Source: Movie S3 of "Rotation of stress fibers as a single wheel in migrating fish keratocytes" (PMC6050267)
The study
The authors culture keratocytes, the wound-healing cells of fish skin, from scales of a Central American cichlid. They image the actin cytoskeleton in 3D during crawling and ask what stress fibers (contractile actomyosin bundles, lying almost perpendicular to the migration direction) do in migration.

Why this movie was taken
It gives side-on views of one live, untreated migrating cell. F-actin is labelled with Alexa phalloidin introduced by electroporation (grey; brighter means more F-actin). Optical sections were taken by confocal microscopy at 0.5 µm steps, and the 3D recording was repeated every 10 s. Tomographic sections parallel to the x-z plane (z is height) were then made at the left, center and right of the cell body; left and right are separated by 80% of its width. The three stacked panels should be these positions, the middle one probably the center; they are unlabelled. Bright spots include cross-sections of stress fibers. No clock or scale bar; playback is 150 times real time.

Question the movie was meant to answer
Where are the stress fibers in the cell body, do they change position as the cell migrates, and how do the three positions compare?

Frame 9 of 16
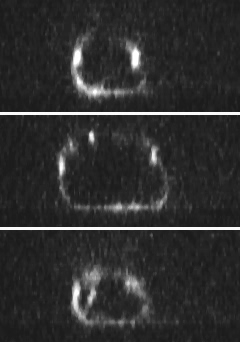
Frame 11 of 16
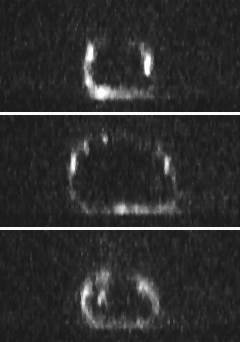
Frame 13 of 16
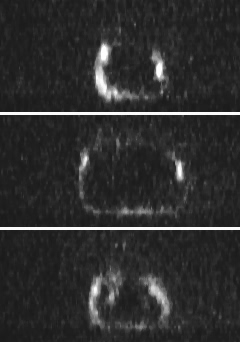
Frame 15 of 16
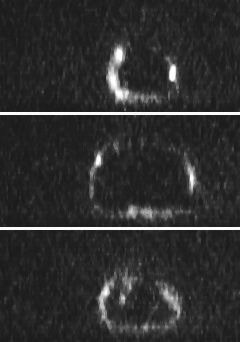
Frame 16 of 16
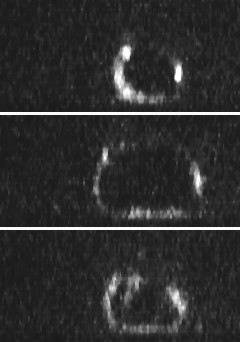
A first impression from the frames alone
Late in the movie the bright flank seems to turn more slowly while still advancing at the same speed, and its bright base starts moving with the body. Seen (rough measurement): over the first 100 s the line between this flank's bundles turns about 50°, but over the last 50 s only about 8°, although the rear wall advances at nearly the same rate throughout. Until about frame 11 the bright basal patch moves at about half the body's speed; the bright rear corner afterwards moves at close to it. The center turns about 14° in the last 50 s and its basal patch still lags strongly. Inference: this side may have passed from rolling with grip to skidding, perhaps because adhesions under it released. Travel would then not need rolling at a fixed ratio, and the two sides could decouple. The notes treated the slow frames as irregularity or z noise.

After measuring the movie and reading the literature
Cell's internal wheel slows; skidding not proven
In one crawling fish skin cell, the ring of contractile fibers that turns like a wheel lost over a third of its turning speed in two and a half minutes in all three places measured, most on its bright side, while the cell's image kept advancing at almost the same rate; because debris in the same recording also moves along, drift of the sample may explain part of that advance and skidding is not proven.

What would decide skidding is missing: this movie has no adhesion label and no fixed substrate mark, and debris in the companion movie S2 moves along with the cell. What follows concerns one cell.

Fish keratocytes carry a cage of stress fibers around the cell body that turns as the cell crawls. The first reader proposed that the bright flank, late in the movie, stops gripping and skids.

The slowing is real. On that flank, the paper's Right section, the line joining the two main bundles turns 49° in 100 s and then 12° in 50 s, about 5.8, 4.0 and 2.3° per frame, while the rear wall advances 6.7, 6.0 and 6.1 px per frame. This angle ignores height shifts of the stack, and scatter about a smooth curve is 1.2°.

It is not special to that flank. All three sections end slower than they began: centre 4.6 to 2.8, left about 5.2 to 3.3° per frame. The bright side slows most; the left shows no further late slowing.

Nor is it a passage from grip to skid. From the start the basal patch moves at half the body's speed, near what partial rolling predicts. Its late acceleration is partly geometry. The patch reaches the rear corner by frame 12 and stays 15-17 px from the wall, while F-actin low on the rear wall brightens relative to the forward base. Away from the corner the evidence is mixed: the centre base is faster late than mid-movie but not than early, and the left base does not speed up.

Sample drift is a serious rival for the travel half of the claim. A debris particle in S2 moves at about four fifths of the cell's speed along the image over frames 10-16 and about half later. Its vertical jitter matches the cell's (r = 0.71, p = 0.0002) but its horizontal jitter does not (r = 0.13). Shared focus shift, drift, flow or tethering could each be involved. Drift leaves rotation untouched. Falling signal-to-noise leaves light damage open as a cause of slower turning. Adhesion release is untested.

The source paper reports that rotation accounts for about half the travel and that ventral fibers slip in fast cells. It plots one angular velocity per section and cell, finds no difference among sections over 12 cells, and shows this cell to 120 s. A later review proposes unequal side rotation for steering as a hypothesis. What remains new is small: a time course, in one cell, of slowing rotation under nearly steady image motion. Other cells in 3D, with a fixed landmark, would decide whether slip changes within a cell.

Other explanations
1. Sample/stage drift inflates advance and base speed. For: in S2 a debris particle steps on average (3.9, 1.9) px/frame while the cell steps (5.0, 2.0) over f10-16, then (2.3, 1.2) against (4.5, 1.3) over f18-30; frame-to-frame jitter in image y is shared by particle and cell (detrended r = 0.71, permutation p = 0.0002). A second particle enters from f26 moving the same way. Against: x jitter is not shared (r = 0.13, p = 0.29); y jitter may be focus shift seen in a tilted view; the particle appears abruptly and could be settling, carried by flow or tethered; nothing serves as reference before f10; drift that large would put the centre base sliding backward. Rotation is unaffected. About 45% that it materially changes the slip reading.
2. Basal speed-up is corner geometry: patch-to-wall distance stops at 15-17 px, rear-wall ratio doubles. Against: the centre base, away from its corner, is faster late than mid, though not than early. About 80% contributes on the right.
3. Light damage, bleaching or phalloidin slows rotation. For: background SD 2.9 to 5.8, consistent with per-frame rescaling; haze in late S2. Against: advance holds. About 35% contributes.
4. Narrowing cell or sections crossing curved bundles at changing places. For: S2 outline major axis 264 to 227 px by f16; bundle separation 59.7 to 56.2 px; right advances fastest. Against: outline angle changes only about 1° by f16; centre slows too. About 30% for the extra right-side slowing.
5. Height noise alone. Against: 1.2° scatter against a 3.5°/frame fall on the right. About 3% there; it could account for the left's late irregularity.

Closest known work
Nearest: PMC6050267 (source, opened). Same cell; already reports ventral slip and rotation giving only half the speed; uses one rate per section and cell. Left as new: a time course in 1 cell. PMC12582641 (Okimura review 2025, opened): repeats the half-speed point and hypothesises that unequal contraction makes radius and/or angular speed differ between sides and steers the cell; no time-varying rotation or slip in the passages read. PMC3086868 (abstract opening only, not opened): adhesion strength changes keratocyte shape and variability of protrusion/retraction. PMC10449835 (abstract opening only, not opened): fast and slow migration modes in keratocytes. Anderson 1996 and Svitkina (rolling from bead movement) are cited by the source; not opened.

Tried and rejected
Sharp switch near f11: right prefers a smooth curve, centre a hinge at f8.5, so neither supports it. Slowing on the bright flank only: rejected, 3 of 3 sections slow. Base speed-up in every section: rejected, absent on the left and not monotonic at centre. S2 debris as a fixed landmark: it moves; shared y jitter, unshared x jitter, unresolved. S2 left-side (tail) window tracking fails after f14 and outline segmentation after about f24. Late basal correlation on the right is too scattered. S4/S5 kymographs not quantified over time. Ten literature-search slots not all used; the searches run found no within-cell rotation time course.

